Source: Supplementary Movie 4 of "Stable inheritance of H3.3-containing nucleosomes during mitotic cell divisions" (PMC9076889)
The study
The authors label histones already present in living mouse embryonic stem (E14) cells with a fluorescent dye, wash the dye out, and film single cells to follow the old (parental) histones H3.1 and H3.3 over a cell cycle, in wild-type cells and in cells with altered replication proteins or histone chaperones.

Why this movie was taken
It is the Pole4 knockout film in a set on H3.1 that also includes wild type, a Mcm2 mutant (Mcm2-2A) and the double mutant. Pole4 is a subunit of the leading-strand DNA polymerase epsilon. A SNAP tag is fused to H3.1 at its own gene (Hist1h3g). Red is the dye TMR bound to H3.1-SNAP after a 30 min pulse; histone made after the wash-out is not labelled. Single panel. Spinning-disk imaging, each frame a maximum projection of a z-series (3 µm steps, 21 µm deep); the methods give one frame per 20 min for 16 h, but this file has 40 frames and no printed clock. Scale bar (white) 10 µm.

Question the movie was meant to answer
What happens over time to the amount and distribution of labelled old H3.1 in cells lacking Pole4?

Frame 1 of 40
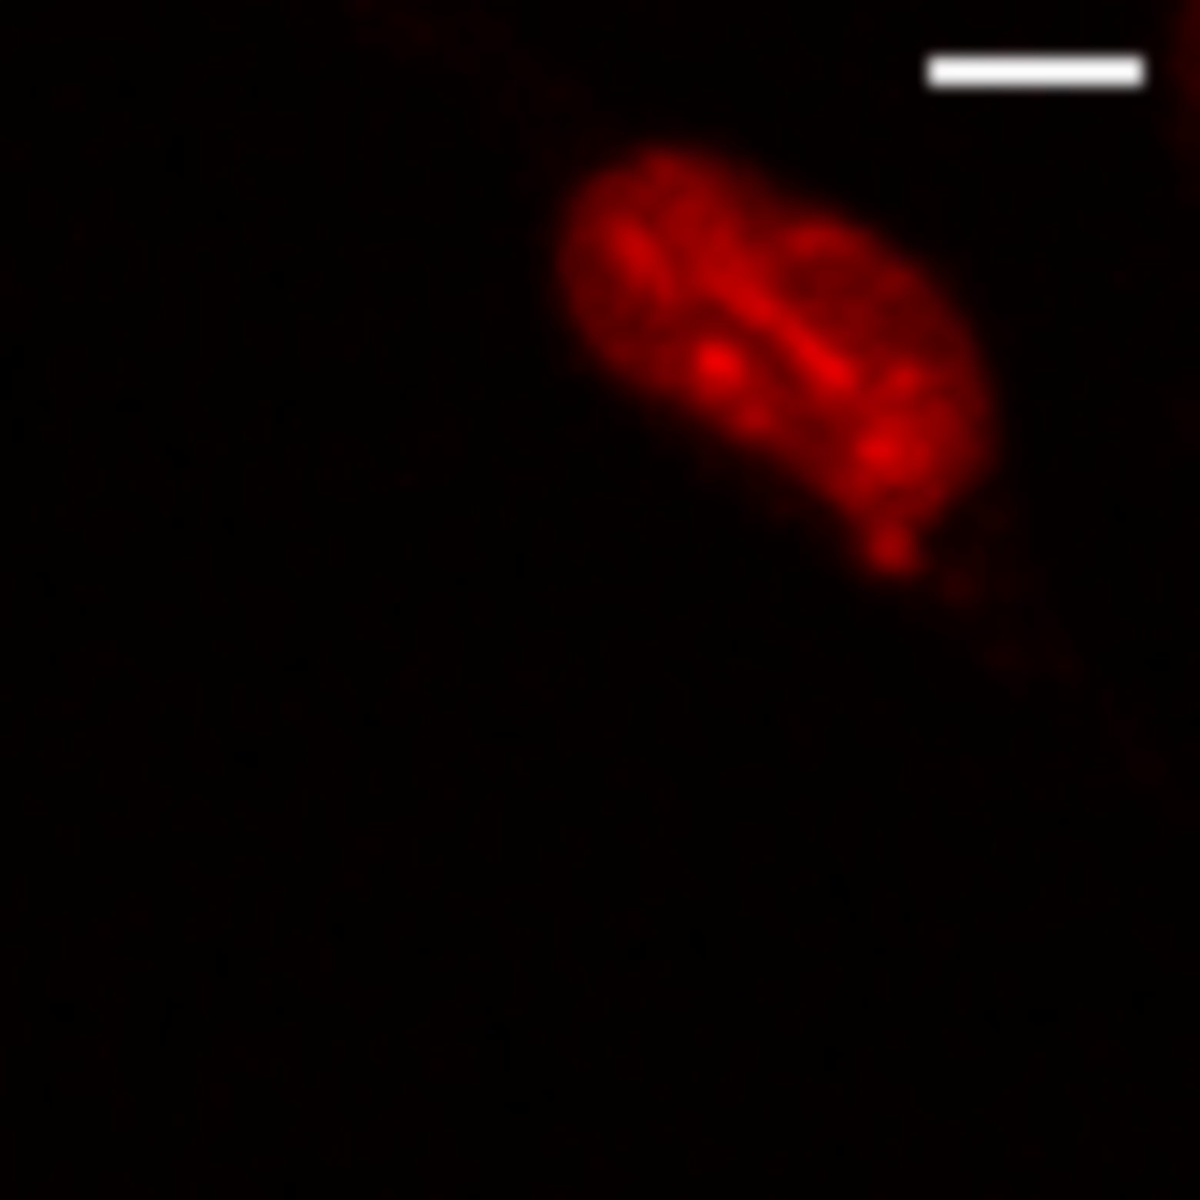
The old H3.1 in this Pole4-knockout stem cell is packaged in interphase chromatin. TMR-labelled histone fills one intact, elongated nucleus, roughly 20 µm or more long, with no condensed chromosomes or mitotic plate. The H3.1 is concentrated in several foci and a long central ridge, which are probably pericentric heterochromatin clusters (chromocenters) and compact chromatin around nucleoli, while the dimmer areas would be looser chromatin or nucleoli. A small labelled knob at one end could be a nuclear bud, a micronucleus or a chromocenter at the edge. Very faint signal along the tapering cell processes may be unincorporated histone or residual dye.

H3.1 is normally deposited during DNA replication, by CAF-1. As a fork passes, it displaces old H3–H4, which must be caught and returned to the daughter strands. In other work, MCM2 favours transfer to the lagging strand and POLE3–POLE4 to the leading strand. Because new H3.1 is dark, falling signal can report loss of old histone, once halving at division and bleaching are considered. The film therefore asks whether old H3.1 is kept without Pole4, perhaps by rerouting to the other strand, or lost. Strand choice itself cannot be resolved here, and one frame cannot show whether this cell is in G1, S or G2.

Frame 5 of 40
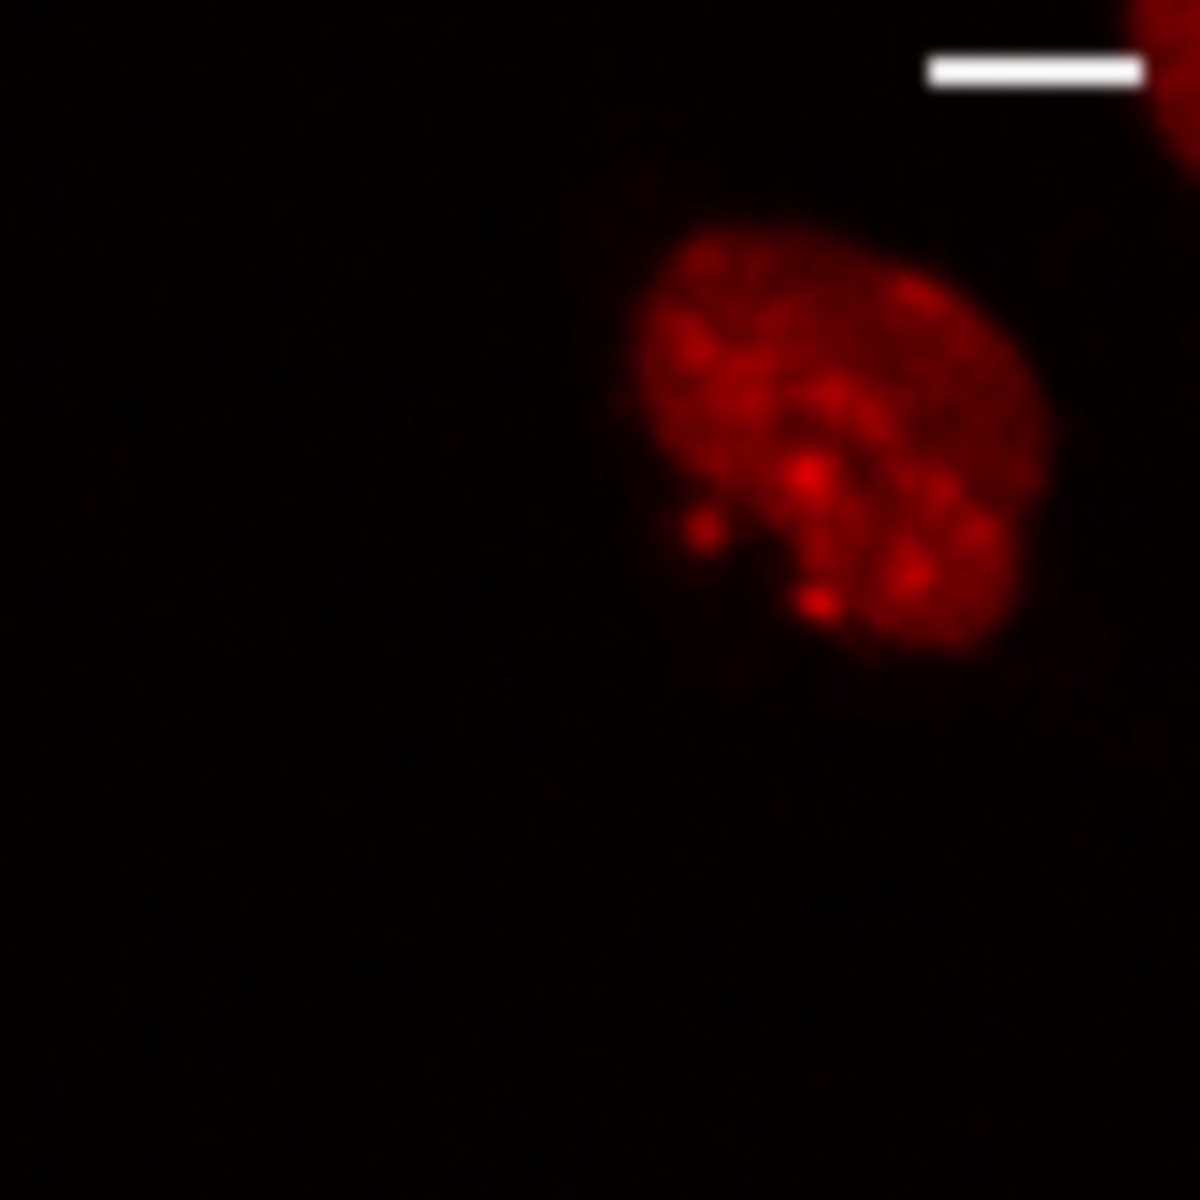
The cell remains in interphase and keeps its old H3.1 in chromatin while its nucleus changes shape. The nucleus has become broader and rounder, and the faint cell processes have almost disappeared, so the cell has probably relaxed or retracted its elongated form. The central ridge of H3.1 broke up by frame 3 as the nucleus was reshaped. It was therefore perhaps a fold in the nucleus or chromatin seen edge-on rather than a lasting domain, while compact chromocenter-like foci persist.

The knob in the first note now looks like one of two small bodies, since they change position around the nucleus and one is clearly separate from it. Micronuclei fit best, though labelled debris or dye-bearing vesicles remain possible. Pole4 loss causes replication stress in other work, which can produce micronuclei, but one cell cannot establish that link.

Average H3.1 signal is slightly dimmer but covers a wider nucleus, so spreading, possibly with some bleaching, could explain it without histone loss.

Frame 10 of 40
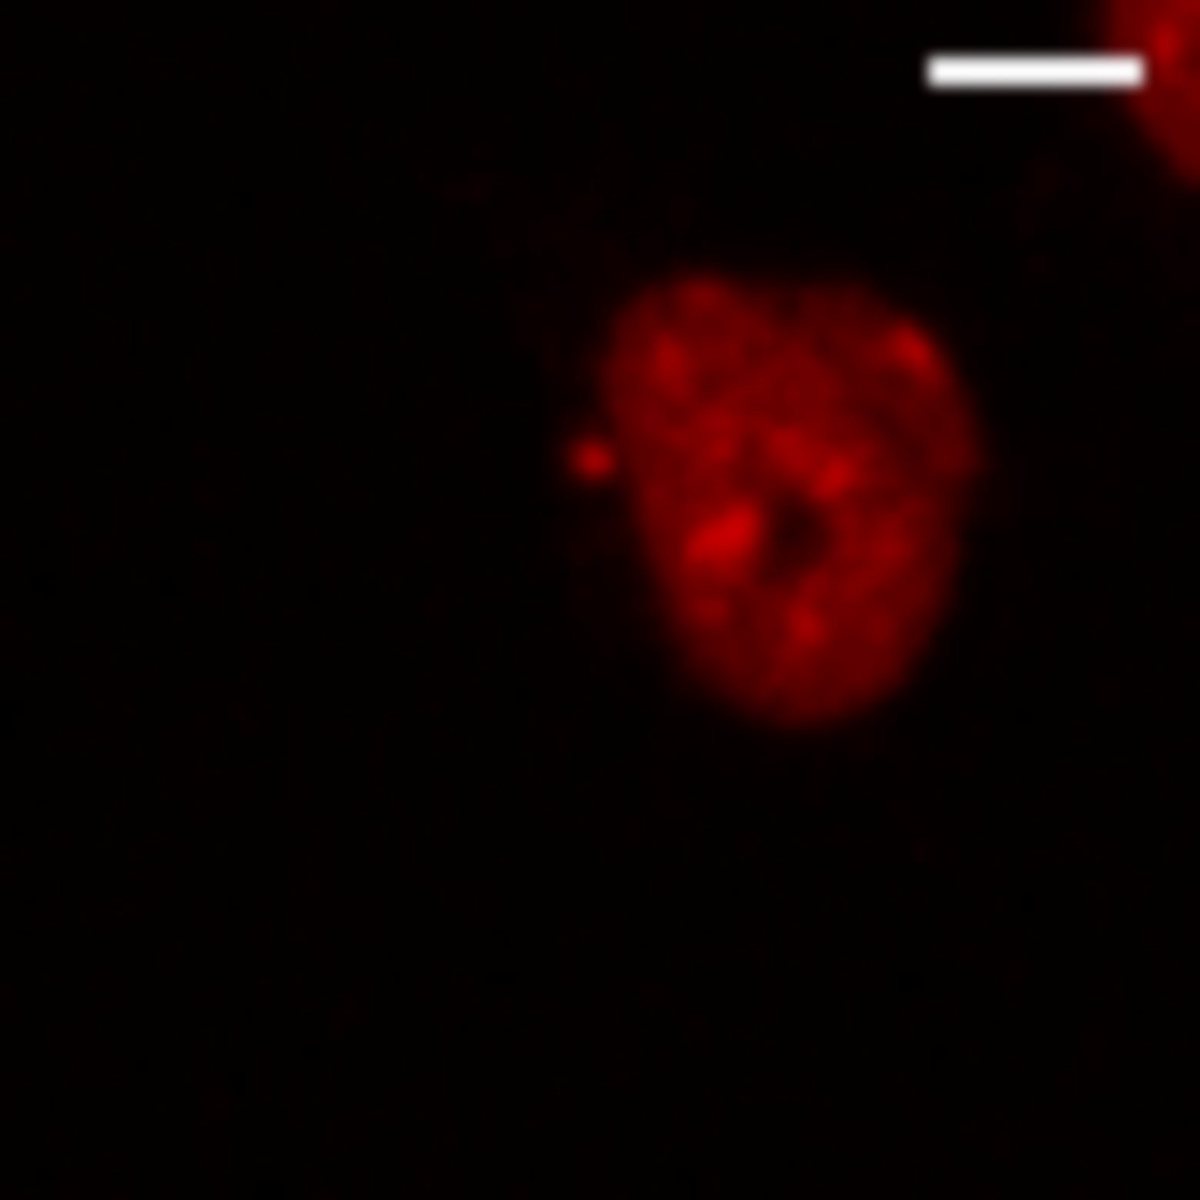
The cell is still in interphase and holds on to its old H3.1, with no chromosome condensation. Average nuclear signal changes little, giving no sign of rapid loss, though this does not show whether replication forks are active.

The clearest change is inside the nucleus. From frame 7 a histone-poor space becomes distinct, bordered by bright H3.1 foci. It is probably a nucleolus with chromocenters gathered around it, a common arrangement in mouse cells. Because a hole survives the maximum projection, the nucleolus must span much of the nuclear depth, so a flatter or turned nucleus could reveal it as readily as nucleolar growth or fusion. The nucleus has also broadened and turned, and is slightly indented by frame 10, so the cell is still moving or reshaping it.

The two small bodies separate, come together in frame 8 and leave only one visible outside by frame 10. The other has probably passed over or under the nucleus, since a similar disappearance in frame 6 reversed; re-incorporation is not shown. This mobility fits micronuclei or dye-bearing vesicles.

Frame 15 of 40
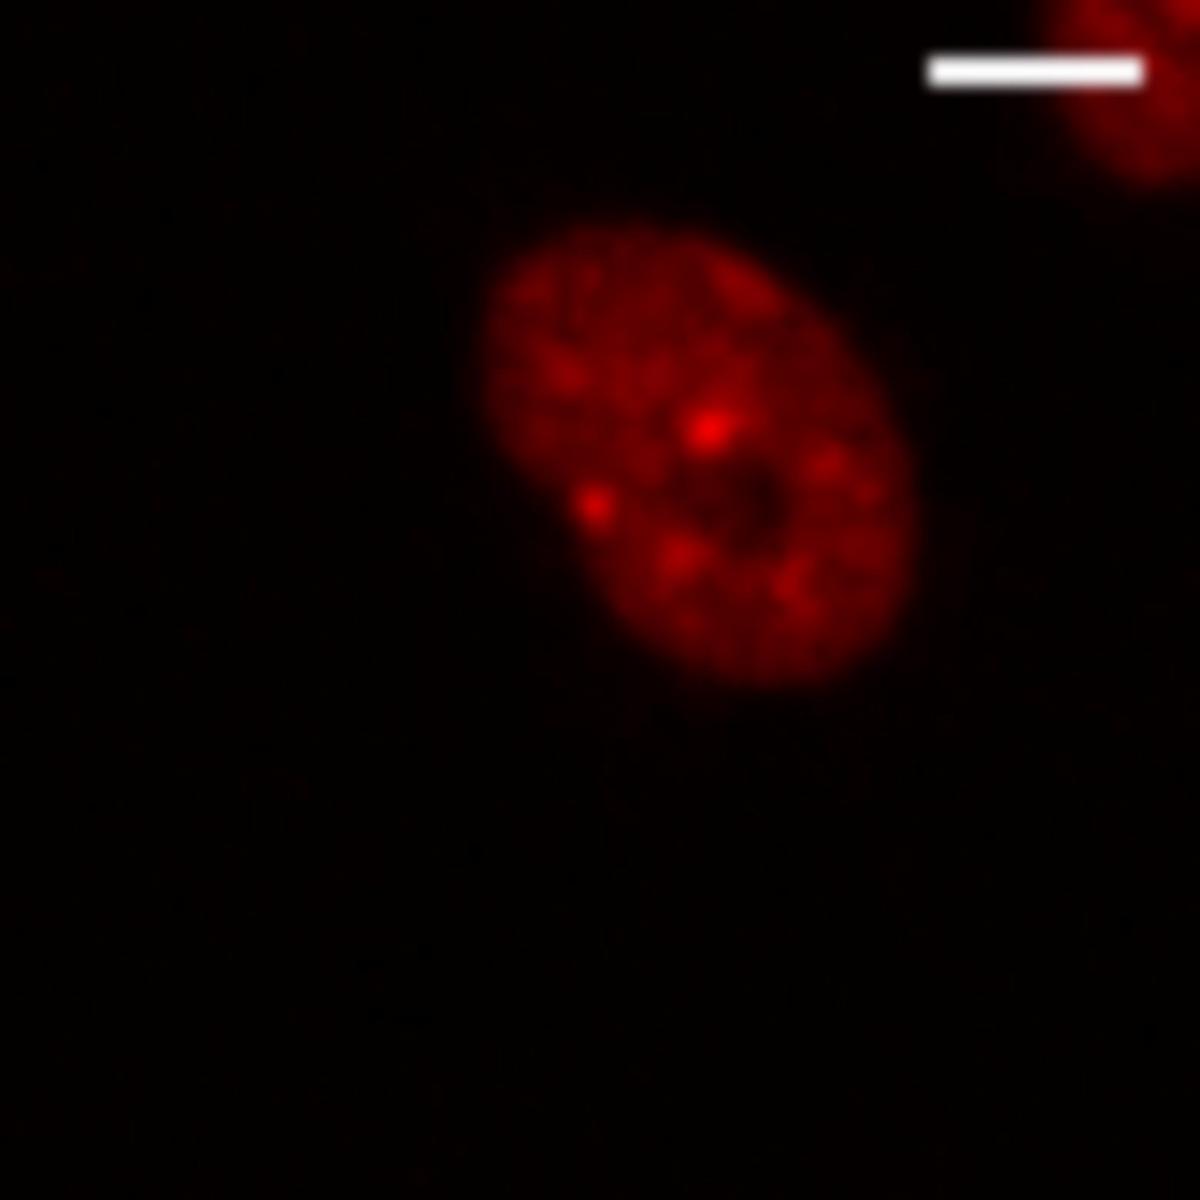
The cell stays in interphase and keeps its old H3.1 in a stable chromatin layout. The histone-poor space persists with much the same bordering foci, and one focus stays at the nuclear edge as the nucleus elongates, which strengthens the reading of a nucleolus ringed by chromocenters.

One bright spot behaves differently. It lies near one end of the nucleolus in frames 11–12, is gone from there in frame 13, when a focus about 7 µm away near the nucleolus brightens, and is back by frame 14. If this is one object, it moves too far for a tethered chromocenter and is probably the missing second body crossing above or below the nucleus. The other body sits in an indentation that deepens until frame 13, then shallows. Cytoskeletal forces or a perinuclear structure may shape this dent, but neither is labelled.

The nucleus covers about 6–10% more area and its average signal falls by about 5%, so the signal summed over the nucleus is unchanged. The same H3.1 is therefore being spread over a larger, probably flatter or growing nucleus, with no sign of net loss or strong bleaching. The neighbouring nucleus also looks dimmer, but it is only partly in view, so its own spreading cannot be excluded.

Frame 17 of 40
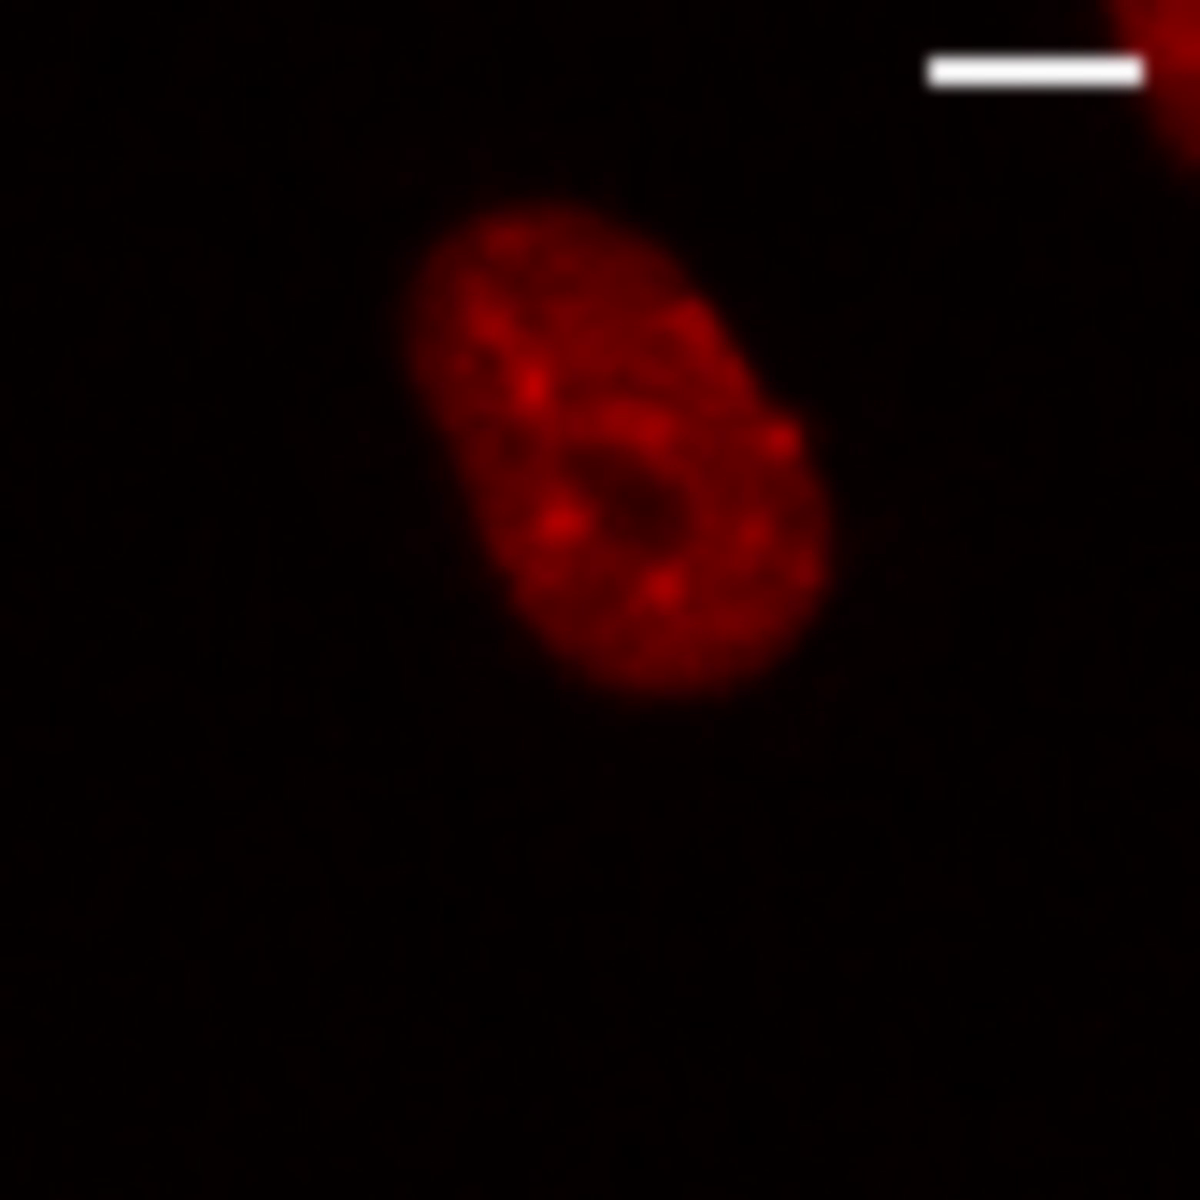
The cell is still in interphase and its chromatin-bound H3.1 stays in place while the small labelled bodies keep moving. The nucleolus-like space is wider and more elongated by frame 17 but is still bordered by foci on its lower side and a band of H3.1 above. A turn of the nucleus could explain this as well as nucleolar remodelling.

The bright spot that lay beside this space moves away in frame 16, leaving the band behind, so it was probably a mobile body overlying perinucleolar chromatin. The body in the indentation shifts inward in frame 16, and by frame 17 a body sits at the opposite nuclear edge. Identities cannot be followed across this step, but at least one body probably crossed over or under the nucleus. The old dent has largely flattened and a shallow one lies by the new position, so a body, or a perinuclear structure carrying it, may be pressing on the nucleus.

Nuclear signal shows no marked drop, giving no evidence of abrupt H3.1 loss.

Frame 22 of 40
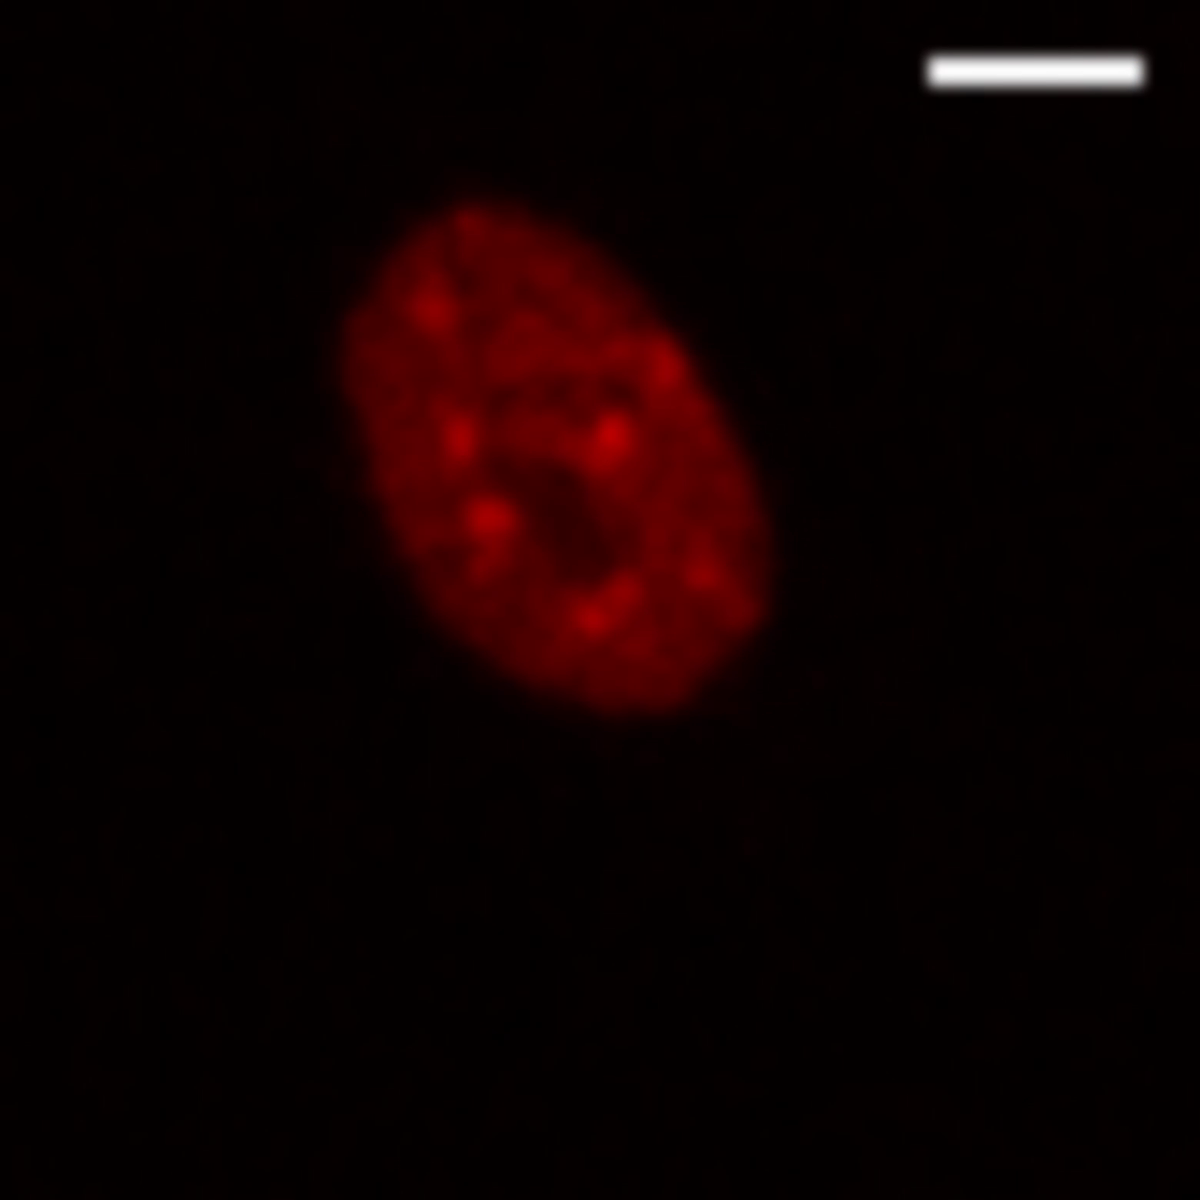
The cell remains in interphase and keeps its old H3.1 in chromatin, with foci still around the nucleolus-like space. The nucleus keeps enlarging: its projected area rises by about 6% while average signal falls by about 6%, so the summed signal stays level. The dimming is thus dilution of the same old H3.1 over a larger nuclear outline, and neither bleaching nor histone turnover is needed to explain it. The neighbouring nucleus has left the field.

The mobile body probably moves along the nuclear edge to meet a resident focus. The two overlap as one very bright spot in frame 18, separate by frame 19 and flank a notch in frame 20. By frame 21 one spot is gone and the edge is smooth, which supports a link between the body and local denting. It may have crossed over or under the nucleus again. The bright spot beside the nucleolus in frames 21–22 need not be that body, because a focus was already there in frame 19, when both edge spots were visible.

